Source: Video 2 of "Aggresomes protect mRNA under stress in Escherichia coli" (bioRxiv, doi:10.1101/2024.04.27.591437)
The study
The authors expose E. coli to stresses that lower ATP (arsenite, HokB toxin, starvation) and study aggresomes, membraneless protein-rich bodies in the cytosol, asking how mRNA relates to them. They use live imaging, RNA sequencing and physical modelling.

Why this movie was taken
The text groups Videos 1-4 as cells without arsenite, the comparison for movies of arsenite-treated cells. One live cell is shown in a single panel; the yellow dashed line is taken to be the cell outline, as in the paper's figures. Cyan is mRNA carrying eight copies of the Pepper RNA aptamer, which fluoresces with the dye HBC530. The strain also carries HslU-mCherry, an aggresome marker (magenta in related figures); no magenta is evident in the two frames checked. The transcript is probably nlpE, judged only from the order in which genes are listed (nuoJ, nlpE, glpK, mukF). Imaging was by structured illumination microscopy. There are 10 frames; no clock is printed and the interval is not stated for this file. The white scale bar is unlabelled, probably 1 µm as in the related figure.

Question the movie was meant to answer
Where in an unstressed cell is the labelled mRNA, and does its distribution change over time?

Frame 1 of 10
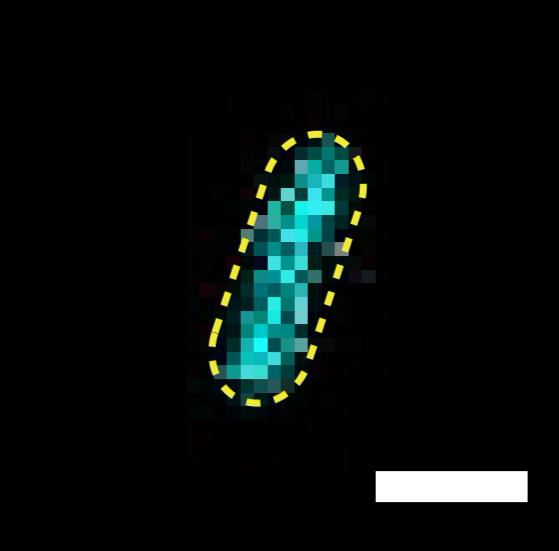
This unstressed E. coli cell holds its Pepper-tagged mRNA, probably nlpE, throughout the cytosol rather than gathered in one body. The transcript carries eight Pepper aptamers, and HBC530 fluoresces strongly only when bound to them, so the signal reports tagged RNA and not its protein. It runs almost pole to pole along the rod, with several brighter patches and no single dominant focus. Those patches could be a few transcripts close together, but variation between neighbouring points is too noisy to call them clusters from one frame. Weaker signal along the flanks may simply reflect the thinner edge of a rounded cell or a loosely drawn outline.

In growing bacteria, mRNAs are typically made at the nucleoid, translated by ribosomes even during synthesis, and degraded after a lifetime of about 6-7 minutes (PMC4488752). ATP supports this turnover and helps keep the cytoplasm fluid. When ATP falls, proteins can condense into aggresomes, and the study asks how mRNA relates to those bodies. HslU-mCherry would mark one, but no HslU signal is detectable here; the few paler points show no marker colour and are best read as RNA signal or noise. Without arsenite, this cell sets the baseline, and later frames will test whether the mRNA stays dispersed.

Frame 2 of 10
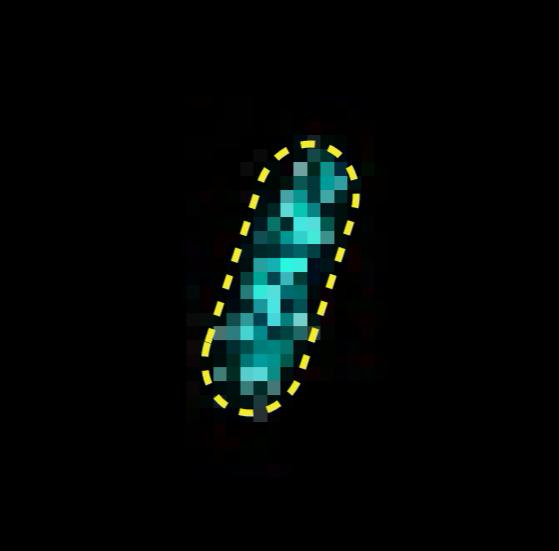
The cell keeps its tagged mRNA spread along most of the rod, and the transcripts have not collected into one body. The brighter patches have changed unevenly. One in the upper third stays in roughly the same place relative to the cell, the signal near the lower pole is weaker, and a dim gap now separates the upper patch from mid-cell. This is what transcripts moving through a fluid cytoplasm could look like, since in other work bacterial mRNAs, even when loaded with ribosomes, shift locally within seconds. With no known interval, and with pixel noise this large, neither a diffusion rate nor any single patch's path can be read.

The overall signal looks slightly lower, which could be RNA decay, bleaching of the Pepper-bound dye, or focus drift; one step cannot tell these apart. Still no distinct HslU focus is evident, so the dispersed baseline holds so far.

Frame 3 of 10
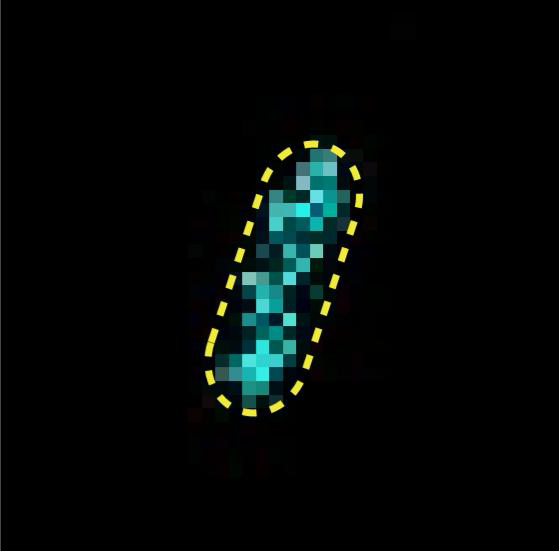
The cell is still redistributing its tagged mRNA without gathering it into a lasting body. Transcripts have thinned in the middle third, which now holds about 33% of the signal against 40% one frame ago, and are relatively richer toward both ends. The upper third keeps a loose excess, now spread closer to its pole than the earlier compact patch, and signal near the lower pole has strengthened slightly. Transcripts moving through a fluid cytoplasm, or in and out of the focal plane, could do this, though noise from few photons could produce much of this flicker.

Total signal has slipped again, to about three quarters of the first frame. The lower pole's gain shows that local change is not simply uniform fading, but net RNA decay, bleaching or focus drift may be lowering the whole.

The sparser middle could hint at the nucleoid, since in other work ribosomes and the mRNAs they translate concentrate outside the DNA, including at the poles (PMC4488752). That is only a guess here: DNA is not labelled, and mid-cell was bright one frame ago. No HslU focus is evident, so the lower patch cannot be called an aggresome; whether it persists is the next test.

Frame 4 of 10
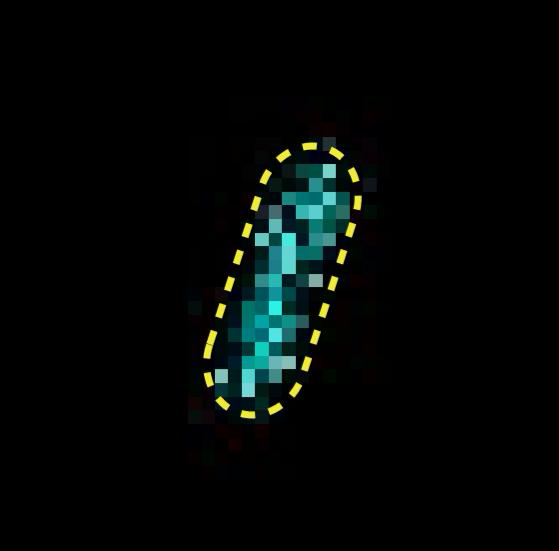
Mid-cell has filled in again: the middle third of the cell now holds about 39% of the tagged mRNA against 33% one frame ago, and the signal runs as an almost continuous band along the long axis. That weakens my earlier guess that the nucleoid was keeping mRNA out of the middle. A stable nucleoid should exclude RNA from the same region frame after frame, although an unlabelled nucleoid could still have a weaker effect hidden in this noise.

The lower-pole patch has loosened into scattered spots, but the region's share of the mRNA has barely changed, so this is a small local rearrangement and not the loss of a body. Across four frames, brighter patches have come and gone while the transcripts stay spread along the rod. Mobile mRNA in a fluid cytoplasm could explain this, but photon noise alone could produce much of the flicker.

Total signal is now about a quarter below the first frame, a gradual decline that decay, bleaching or focus drift could cause. The few paler points are scattered and change place, so they give no evidence of an HslU-marked aggresome.

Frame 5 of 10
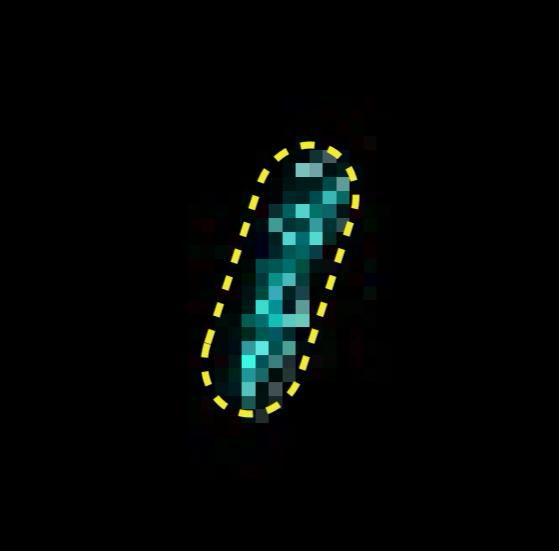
The cell keeps its tagged mRNA dispersed along the rod, and no condensed body has formed by the halfway point. The bright stretch above mid-cell in the last frame has faded to weak, even signal, while small bright spots now lie on one side near the lower pole and across the upper third. These changes are no larger than the earlier flicker, so they are not evidence of transport toward a pole.

The informative part is what does not persist: a body that trapped mRNA should stay bright in one place, and no patch has done so. Tagged mRNA still reaches close to both poles, consistent with transcripts free to spread through the cytosol.

Total signal has meanwhile fallen at every step, to roughly 64% of the first frame, while the relative distribution along the cell has changed little. That fits a loss shared by the whole cell, from bleaching, drift out of focus, or RNA decay outpacing new synthesis; nothing here separates them. Paler points toward the edges and upper pole carry no detectable HslU colour and form no compact focus.

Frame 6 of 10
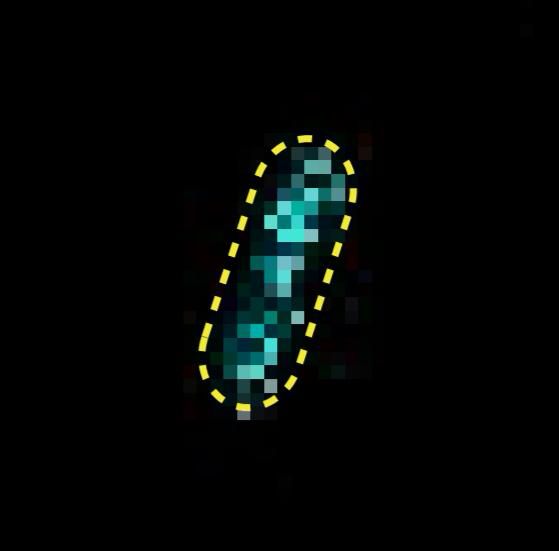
The cell's tagged transcripts are unevenly spread again, with a tighter local excess in the upper third and a sparse stretch just below mid-cell, which holds about 17% of the signal against 25% one frame ago. mRNA is still present on both sides of that gap and near both poles, so the transcripts have not been drawn into one body. Even the densest tenth of the cell holds only about 18% of the signal; in this study's arsenite-treated cells with polar bodies, one tenth holds roughly 40-50%.

The upper third was also bright early in the movie. Its return could mean that transcripts revisit a favoured region, perhaps near the gene where they are made or in ribosome-rich cytoplasm outside the DNA, but neither is labelled. Chance crowding of a few mobile molecules, plus photon noise, explains it as well.

Total signal is nearly level with the last frame, so the earlier decline has slowed. A small pair of paler points near the upper pole recurs from the last frame, but it has no detectable HslU colour and lies apart from the brightest mRNA, so it is not evidence of an aggresome.

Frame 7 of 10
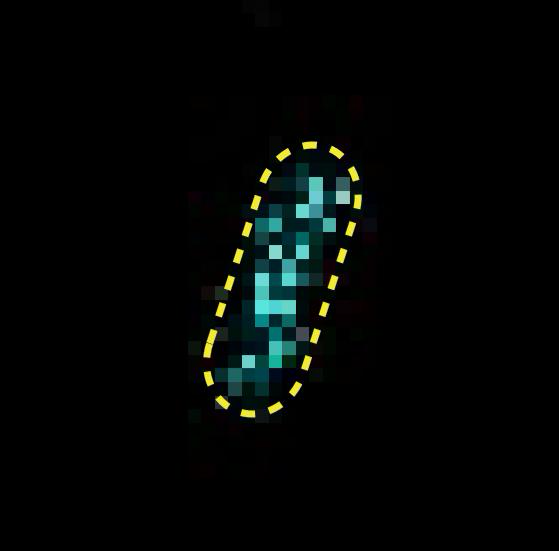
The cell's tagged mRNA has loosened again in the upper third, where the tight excess of one frame ago is now a handful of separate spots. Signal has gathered instead around and just below mid-cell, filling the stretch that was sparse, while the lower pole has nearly emptied: its end quarter holds about 16% of the signal, the least so far. A body that bound transcripts firmly should have outlasted this interval, so the upper patch was more likely a brief crowding of mobile mRNA, or noise. Its loss also weakens my suggestion of a favoured region there, although an unlabelled gene or ribosome-rich zone could still bias where transcripts are found.

The mid-cell gain and the losses toward the ends need not be the same molecules moving: diffusion, focus changes and photon noise would look alike at this sampling. Total signal has dropped to its lowest yet, a little over half of the first frame, so part of the polar thinning may be weak signal falling below what can be seen. No HslU focus is evident, and a pale spot on the nearby flank is too small and isolated to call an aggresome.

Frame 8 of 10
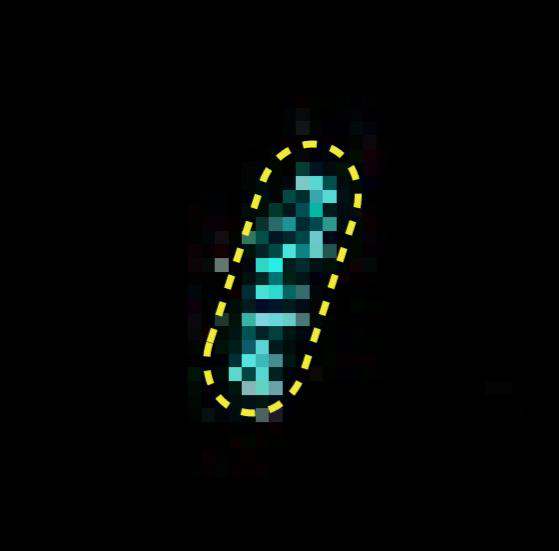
The cell's tagged mRNA is again abundant near the lower pole, where only a few weak spots lay one frame ago, yet transcripts still extend through mid-cell and up to the opposite pole. In other work aggresomes are about 300 nm across and often sit near poles (PMC13386906), so this is a place to look for one. The polar excess is loose and broken by dim gaps, however, holding about 26% of the signal in a quarter of the cell's length, only slightly more than an even share. It is more likely a passing crowd of mobile transcripts, or noise, than a condensate.

Total signal has recovered by about a fifth from the last frame, though it is still a third below the start. A partial rebound is hard to explain by irreversible bleaching alone; the cell moving within the focal plane, new synthesis, or fresh dye binding could each raise it.

Pale points lie around the lower-pole patch and also outside the cell outline. They show no HslU colour, so they mark no aggresome.

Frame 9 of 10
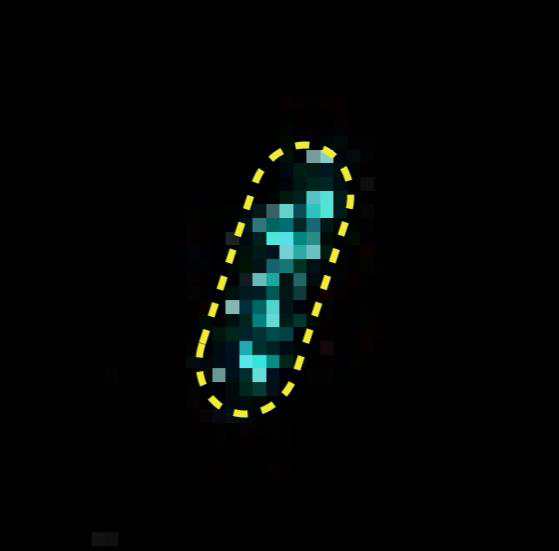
The cell's tagged mRNA has shifted its balance back to the upper third, where transcripts regroup in at least two separate patches and thin out at mid-cell. The densest tenth of the cell lies there and holds about 20% of the signal, the most uneven moment so far, yet the rest is still spread toward both poles. That region was also bright early on and at frame 6, which slightly revives the idea of a bias toward a gene or ribosome-rich zone. Its pattern differs each time, however, so nothing stable is being rebuilt.

The lower-pole excess has gone: its end quarter holds about 19% of the signal against 26% one frame ago, leaving one small patch. Such a fall fits mRNA dispersing from a chance crowd, and a condensate should have kept its contents, though photon noise or focus could do the same.

The cell shows slightly less signal overall, a drop within the earlier flicker. Isolated pale points at the upper pole and along one flank form no HslU-marked focus.

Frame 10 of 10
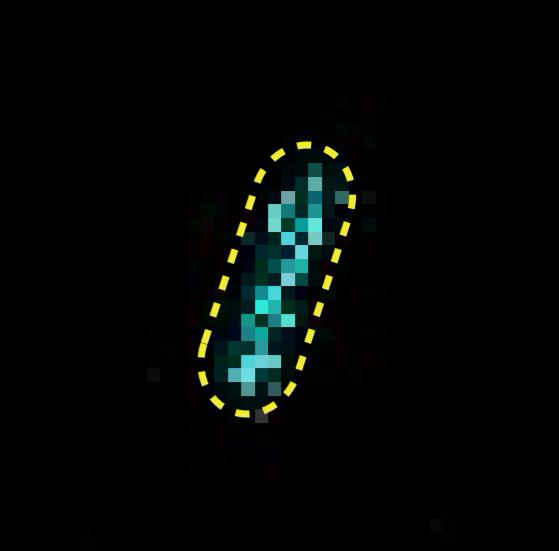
The cell ends the movie with its tagged mRNA still spread through the cytosol, now as a nearly continuous, uneven band from close to one pole to close to the other. The compact groups in the upper third have loosened into smaller spots, and transcripts again occupy the sparse stretch around mid-cell, as in frame 4. This return argues against lasting exclusion from the middle.

A small bright patch sits near the lower pole again, but that end quarter holds about 23% of the signal, the same as in the first frame, after dipping one frame ago. It is no brighter than spots elsewhere and no HslU focus marks it, so it is ordinary local variation and not a growing aggresome.

Across the series, this unstressed cell shows fluctuating mRNA with no progressive condensation. Total signal ends about 40% below the start, most of the loss coming by frame 7 and partly reversing afterwards; bleaching, net RNA decay and focus drift remain possible causes. Mobile transcripts probably contribute to the flicker, but noise and the unknown interval prevent measuring their motion, and one cell cannot establish the norm.

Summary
In E. coli, mRNA made at the nucleoid is normally translated and then degraded within minutes, and ATP supports this turnover and cytoplasmic fluidity. HBC530 lights up the Pepper aptamers, so the signal follows the tagged RNA, probably nlpE. No clock is given, so times are frame numbers. At frame 1 the transcripts run almost pole to pole. Mid-cell thins at frame 3 and fills at frame 4. A tighter group forms in the upper third at frame 6 and loosens by frame 7, when mRNA lies mostly around mid-cell and the lower pole nearly empties. The lower pole is richest at frame 8, falls below its average at frame 9 as the upper third regroups, and returns to its starting share at frame 10. Total signal falls to about 55% of the start by frame 7, rebounds to 67% at frame 8 and ends near 60%. Bleaching, net RNA decay or focus drift could cause this; two of the study's other untreated cells, in Videos 1 and 4, fluctuate without a clear steady decline.

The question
The movie answers it partly. The tagged mRNA is dispersed through the cytosol along most of the rod in all ten frames. Its local distribution fluctuates, but beyond a steady average the pattern in one frame does not predict the next; a weak lasting patch could be missed, while one adding twice the average signal should have shown. The densest tenth of the cell never holds more than about 20% of the signal. In the study's arsenite-treated cells of Videos 6 and 7, polar bodies put roughly 37-52% there and show clear HslU. Here no patch lasts or is marked by HslU, so there is no progress toward a condensed body. No HslU signal is detectable, and perhaps it is not displayed, so the movie cannot say whether mRNA avoids aggresomes. Brightness varies almost independently between neighbouring points, so much of the fine texture is noise. In Bacillus subtilis, mRNAs can reach any position in the cell within seconds (PMC8637298), so frames may be too far apart to follow movement. One cell cannot set the norm.

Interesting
Averaged over time, the mRNA is close to even along the rod, with slight excesses in the upper third and toward the lower pole. A mild depletion over the nucleoid, seen for some E. coli mRNAs (PMC4874777), could do this. Confidence is low, and the cell of Video 1 shows no such dip. Time-averaging many cells with a DNA stain and a ribosome marker would test it.

The transcripts lie mainly along the long axis, not the envelope. In E. coli, mRNAs for inner-membrane proteins are enriched at the membrane, while those for outer-membrane proteins are spread through the cytoplasm (PMC4874777). If this is nlpE, which encodes an outer-membrane lipoprotein, the pattern fits that rule. Confidence is low, because a rounded cell is thinner at its edges and the transcript's identity is inferred. A membrane dye, three-dimensional imaging and an inner-membrane-protein transcript for comparison would test it.

The signal looks thinner and patchier later. As total fluorescence falls, weak regions probably drop below the visible floor, so thinning need not mean that mRNA has moved inward. Free HBC530 exchanges quickly on Pepper RNA and recovers almost at once after bleaching in human cells (PMC12122380), so bleaching is not an obvious cause. I am confident of the loss and unsure of its cause. Varied exposure, focus tracking and blocking transcription with rifampicin would separate bleaching, focus drift and RNA decay.

